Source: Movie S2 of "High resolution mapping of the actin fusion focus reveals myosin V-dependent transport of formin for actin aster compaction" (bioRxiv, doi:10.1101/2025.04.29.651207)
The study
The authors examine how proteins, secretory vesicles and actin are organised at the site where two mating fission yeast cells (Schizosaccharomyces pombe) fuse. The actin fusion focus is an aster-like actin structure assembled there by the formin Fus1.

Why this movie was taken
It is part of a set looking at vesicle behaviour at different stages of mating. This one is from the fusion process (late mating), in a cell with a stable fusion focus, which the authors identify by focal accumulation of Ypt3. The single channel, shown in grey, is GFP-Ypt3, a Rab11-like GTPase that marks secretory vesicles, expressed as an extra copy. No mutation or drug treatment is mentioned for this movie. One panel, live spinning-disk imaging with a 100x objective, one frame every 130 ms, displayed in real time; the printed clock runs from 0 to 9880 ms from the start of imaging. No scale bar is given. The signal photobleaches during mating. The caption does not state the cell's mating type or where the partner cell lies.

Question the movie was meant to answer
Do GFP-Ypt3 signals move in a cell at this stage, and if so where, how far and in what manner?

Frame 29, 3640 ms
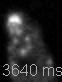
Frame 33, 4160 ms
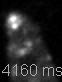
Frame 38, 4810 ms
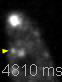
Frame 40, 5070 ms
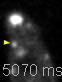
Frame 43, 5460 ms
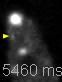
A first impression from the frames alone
The hollow focus recurs: a cap or partial ring around a dim centre at 3640-4160 ms, then a crescent and ring at 8970-9880 ms. Seen: my notes treated the hollow as a late event. At 3640 ms the focus is already a cap with a dimmer underside. At 3900-4160 ms two bright spots are joined by a faint arc on the opposite flank, around a dim gap. It then closes into a saturated mass, and a similar ring and crescent return after 8970 ms. Inference: the focus may have a vesicle-poor centre, with Ypt3 vesicles packed around a dense actin/Fus1 core or against the curved tip membrane, and may alternate between open and compact states. Alternative: the hollow is always present and appears only when saturation falls or the focal plane shifts.

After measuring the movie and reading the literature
Vesicle cluster at yeast mating tip sometimes looks hollow
In one mating yeast cell, the bright ball of secretory vesicles at the tip opens for about 1.5 seconds into a cap around a dimmer patch, while an earlier, similar-looking gap is mostly a second vesicle cluster joining the ball; what causes the dim patch is untested.

No test of cause was possible: the movie has one channel, one plane, one cell and clipped brightness.

Secretory vesicles gather at the tip of a mating fission yeast cell in a bright focus built on formin-made actin. The first reader proposed that this focus is hollow and that the hollow recurs.

What is seen. The centre is dimmer than the rim in 18 of 19 frames of the two named windows and in 0 of the other 58. In frames 66-77 the signal is a cap whose bright side faces the tip in 12 of 12 frames, with a dim patch on the cytosolic side. It keeps its shape for over half a second (correlation 0.81 after five frames). A closed ring appears in 1 of 77 frames. The early episode starts as a cap, but by frames 31-34 it is two spots that merge in frame 35. Much of that gap is space between two clusters, so I would not count it as the same structure recurring.

Is the change real? Clipping hides many hollows: brightening these frames 1.2- to 1.4-fold leaves 12 and then 5 of 19 detectable. Yet none of the 58 clipped frames shows one, and the gap rises from 196 to about 250 between frames 34 and 35. That mildly favours a real change of shape.

Cause. I favour a modest number of clusters slowly rearranging. At similar area, 50-100 random clusters look dim-centred in about 80% of simulations. Two results count against pure chance: the cap persists, and it always faces the tip. Larger, finely filled discs dip too, so the simulation is not decisive. A focal shift is weakened because the nuclear shadow does not follow the episodes.

A vesicle-excluding actin/Fus1 core fits the paper's view that vesicles are too large for the aster centre. But the paper places Fus1 on the membrane side of the vesicles, the opposite of the late dim patch. This remains untested.

In print. Fig. 3B shows this same cell at frames 23-28, including the start of the early cap, without comment in the text read. The late cap is not shown. The nearest known layout is the Neurospora Spitzenkoerper, where the Rab11 orthologue marks an outer layer; Botrytis tips show round or crescent accumulations. What remains new is a second-scale shape change in one yeast cell. Neither other Ypt3 movie opened repeats it, and neither is a fair test.

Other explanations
(a) Vesicles kept out of a dense actin/Fus1 core (about 15%). For: the paper says vesicle size prevents transport to the aster centre and vesicles stay largely outside the Fus1 condensate; Exo70 is about 1.6 times wider than Myo52. Against: the paper puts Fus1/Myo52 on the membrane side of the vesicles, whereas the late dim patch is on the cytosolic side. A tilted view could change this. Untested: no Fus1/actin channel.
(b) Focal shift or tilt (about 10%). For: tip drift; cytosolic spots fade late. Against: nuclear/cytoplasmic ratio is 0.362 in frames 66-77 but also 0.359 in 55-65 with no hollow seen, and 0.257 in 28-34 against 0.302 in 1-27, so it moves the opposite way in the two episodes. Untested: no z-stack.
(c) A permanent hollow, seen only when clipping is low (about 10%). For: hollow detection tracks low clipping. Against: 5-12 of 19 hollows would survive comparable clipping, yet 0 of 58 are seen; the gap fills to about 250 between frames 34 and 35.
(d) Vesicle dispersal or exocytosis along the tip membrane (about 10%). For: focus signal falls late; tip-side cap in 12 of 12 frames. Against: fusion time and exocytosis are unmeasured, and the paper's post-fusion Ypt3 decline takes minutes.

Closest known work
Nearest: PMC7389182 (opened, passages). Neurospora Rab11 orthologue YPT-31 marks the outer, macrovesicle layer of the Spitzenkoerper around a core. Same: Rab11 vesicles around a centre they do not fill. Differs: hyphal tip, stable layering, core holds microvesicles.
PMC12704382 (opened, passages): Botrytis apices show either spheroid or crescent accumulations; the crescent is a time projection. Differs: separate hyphae, not one focus changing within seconds.
PMC9671092 (opened, passages): fission yeast Fus1 foci exclude ribosomes; vesicles near Fus1 clusters in mitotic cells are fewer and more peripheral than at the mating focus. Differs: static tomograms; argues against an empty core in mating.
PMC5409535 (listing only). The tomography paper cited as ref. 23 was not found.
Left as new: a second-scale change of shape of the Ypt3 focus in 1 fission yeast cell.

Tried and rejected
Uniform bleaching: rejected, cytoplasm stays at 46-57 while the focus dims. Recurring closed ring: rejected, 1 of 77 frames. Small solid disc with noise: 0-4% below 0.9, but larger filled discs do dip, so 'solid never looks hollow' is withdrawn. 'Clipping makes alternation untestable' is softened after the re-clipping test. Focal shift is lowered because the nuclear measure does not follow the episodes. My first statement that Fig. 3B shows only a compact focus is withdrawn. Mean radial profiles are nearly flat in many hollow frames, which speaks for crescents, not rings.

